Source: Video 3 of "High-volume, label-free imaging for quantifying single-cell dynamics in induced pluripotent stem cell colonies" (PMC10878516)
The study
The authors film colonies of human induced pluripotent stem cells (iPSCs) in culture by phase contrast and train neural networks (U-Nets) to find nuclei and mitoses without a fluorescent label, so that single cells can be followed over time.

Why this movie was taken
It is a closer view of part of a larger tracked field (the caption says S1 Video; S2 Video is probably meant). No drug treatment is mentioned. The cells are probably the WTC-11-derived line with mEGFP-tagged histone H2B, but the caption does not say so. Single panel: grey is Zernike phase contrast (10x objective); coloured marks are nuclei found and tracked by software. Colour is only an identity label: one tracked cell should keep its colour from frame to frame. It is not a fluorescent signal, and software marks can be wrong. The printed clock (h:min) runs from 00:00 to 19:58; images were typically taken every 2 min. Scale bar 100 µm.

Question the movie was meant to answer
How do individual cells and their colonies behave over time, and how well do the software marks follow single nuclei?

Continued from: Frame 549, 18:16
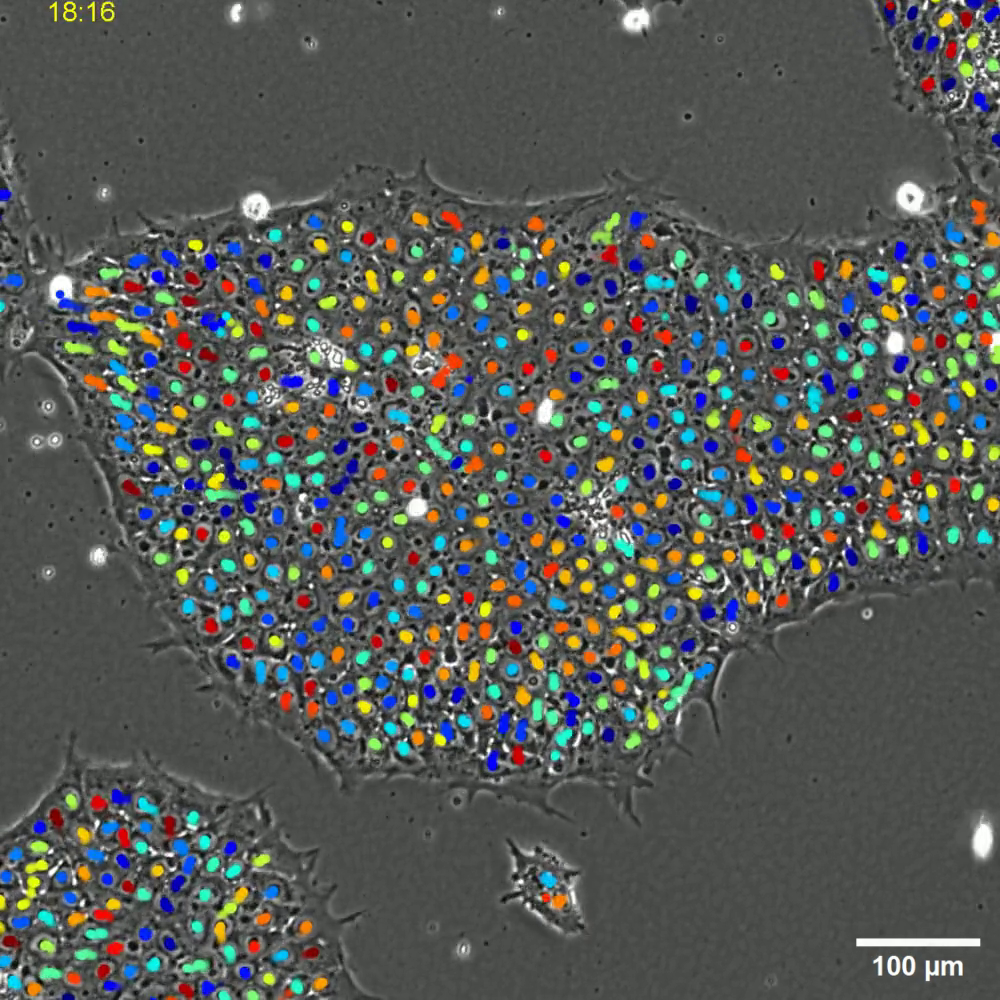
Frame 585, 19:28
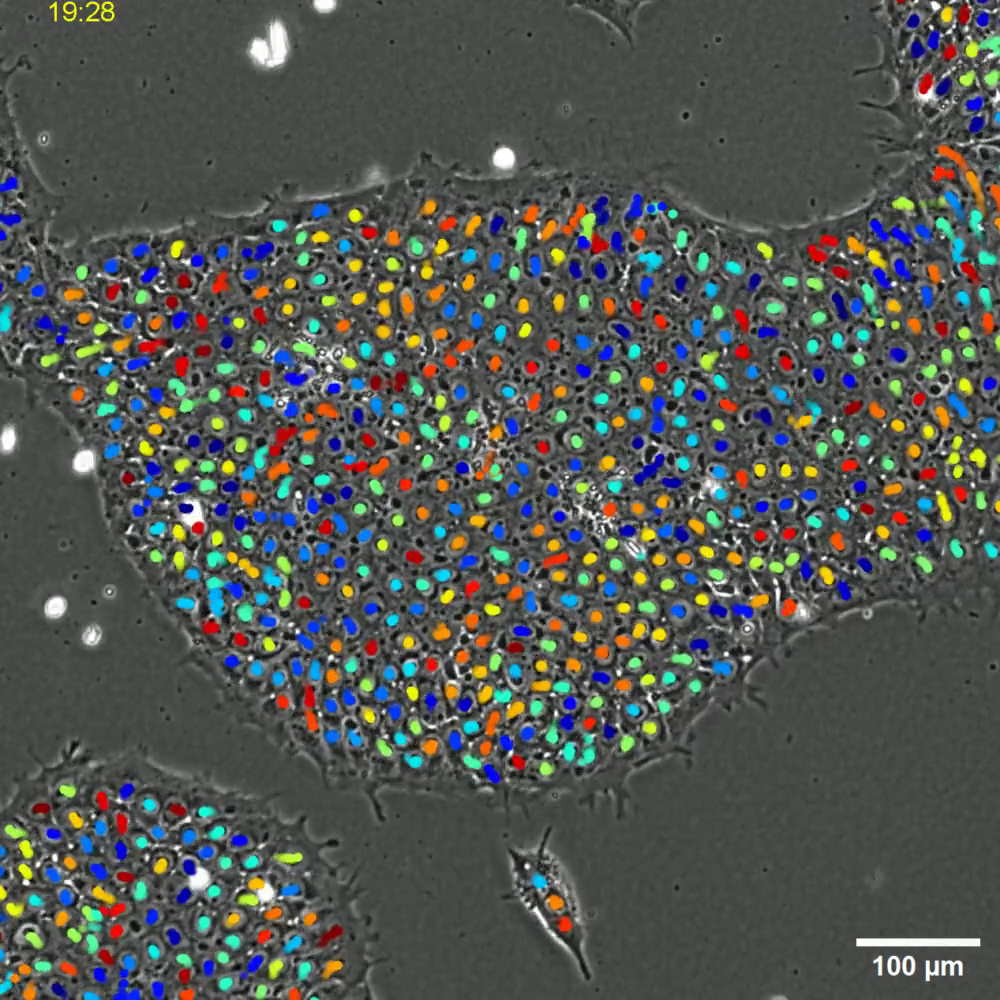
The fused tissue is consolidating its left-hand merger while a similar bridge thickens at its other end, to the upper-right colony. On the left, the bridge widens from about 70 to 110 µm, its concave sides fill in, and larger-colony nuclei advance roughly another 25 µm before most paths shorten. This supports a load-bearing junction whose pull eases as it broadens. On the right, a narrow contact with the smaller colony's arm becomes a wide, concave-edged bridge. By 19:28, nuclei leave long, parallel paths along it, so contraction through cadherin junctions and crawling probably draw these sheets together too.

At the lower right, long processes give way to a fuller flank about 35 µm further out, and cells fill the upper lobe's dip.

The upper-left granular patches shrink while the right-central one persists.

The isolated clump stretches into a spindle whose three marks separate and hold, favouring three nuclei over a false detection. I see no mitotic rounding, so their origin remains unresolved.

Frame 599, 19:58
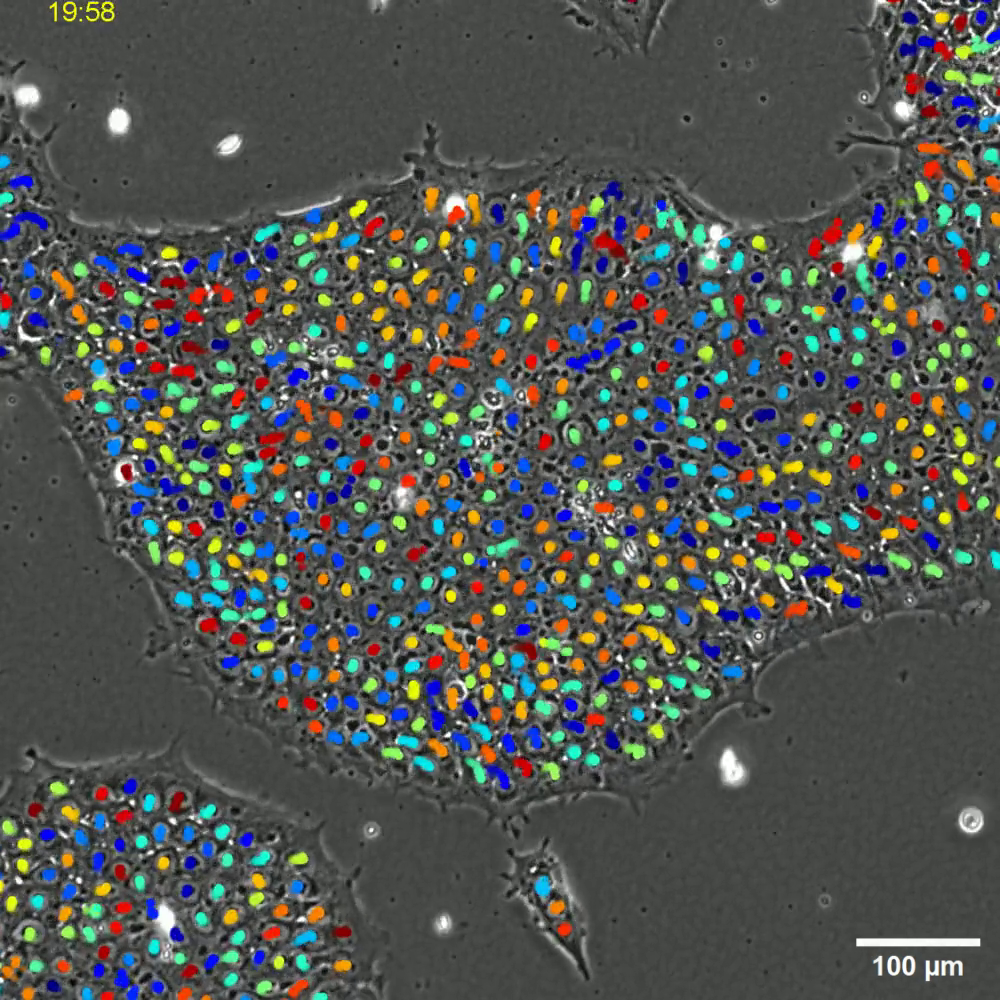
The fused tissue eases its pull at one bridge while renewing it at the other. On the upper-right side, the long parallel paths shorten as the joint fills. At the left bridge, the upper concave corner advances about 15 µm; from about 19:46 its rim becomes smooth and bright, and rim nuclei slide roughly 5-10 µm toward the bridge. This again fits contraction along a tense margin, although crawling could contribute, so the earlier easing there was incomplete.

The upper lobe and lower neck edge gain about 10-15 µm, and a new process extends at the upper rim. By about 19:52, the larger colony's bottom edge forms a spiked point facing the isolated clump, with nearby paths slanting toward it; contact is not clear.

The clump keeps three marks in place, supporting three nuclei. Over the whole film, movement reshapes the colonies while cell number rises in step with area: marks go from about 240 to about 640 as the visible sheet grows about 2.8-fold. Division clearly contributes, because marks split into pairs where the authors' mitosis classifier (S1 Video) finds daughters, at least 55 pairs in this field before 10:00. Cells entering the field also add to the count, so its exact share remains unmeasured.

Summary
Human iPSCs form cohesive sheets whose edge cells crawl and anchor. Cadherin junctions, known from other work, probably transmit actomyosin pull to the cells behind. A lamella from the compact colony met the large colony's waiting tip by about 01:16. By 03:12 facing nuclei had closed from about 95 to 30 µm across a broad bridge, and later notes record the neck thickening and its concavities filling (04:48-16:04). Corners were gained and lost throughout, sometimes with fast recoil (about 02:30 and 04:32), but losing a spike often cost no ground. From 09:48, cells moved toward temporary rim anchors, and this pull eased as the margin advanced. The tissue then joined a colony at the left (17:28 onward) and the upper-right one (strand at about 17:46, wide bridge by 19:28). Granular patches, possibly dying or extruded cells, appeared and faded. By 19:58 the visible sheet was about 2.8 times larger and carried about 2.7 times as many marks, so cell number kept pace with area. Divisions are visible (07:32, 09:46); cells entering the field also contributed.

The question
The movie answers it partly. Colony behaviour is clear: contact, merger and coupled movement show in 00:00-05:56, and the second merger in 17:28-19:58. Single-cell movement is clear over short periods: elongated paths agree with tissue displacement at 11:28, when they converge on the neck's anchor, and at 19:28, along the new bridge. Most visible nuclei carry a mark throughout. Division can be seen when a mark splits, both daughters keeping the mother's identity, and the authors' own mitosis classifier (S1 Video, same field to 09:56) finds at least 55 daughter pairs, with nuclei rising from about 270 to 410. Long-term identity is not established, because colours repeat among hundreds of crowded nuclei and no independent nuclear label is shown. Marks fragment in granular patches (11:28, 16:04), and the isolated clump's marks change in number (05:56-19:58), so mark counts alone give only rough division rates. Lengths rest on the printed bar, which S1 contradicts by about 20%.

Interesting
1. Temporary rim anchors gather cell flow, then fade as notches fill (09:48-12:36, 15:00-16:04). They could be shared contractile foci that smooth a colony's outline. Other human pluripotent colonies have large, unusually stable edge adhesions that pull strongly on the matrix (PMC6802214); these anchors are replaced within hours. The flow is fairly certain; contraction as its cause is moderately so. Traction microscopy, laser cuts of the rim, or myosin inhibition would test it.

2. Bright seams crowd the sheet at 00:00, but by 19:58 much of the interior has thin borders and distinct nuclei, with bright streaks mainly near the joints and rim. Area per marked nucleus stays near 500-650 µm², so the sheet grows mostly by adding cells, not by flattening them; the seams may fade because border tension or cell doming relaxes. Confidence is moderate, since counts are approximate and phase halos depend on more than height. Confocal height measurements and H2B counts would test it.

3. The isolated clump repeatedly attached and rounded, looked like two cell bodies at about 06:40-06:54, held a rounded body that flattened away near 18:14, and carried three marks in a spindle by 19:28-19:58. It may be a viable founder colony, by division or from several original cells. Survival is fairly certain; the nuclei's origin is not. Live H2B imaging from plating, with and without ROCK inhibitor, would distinguish these.

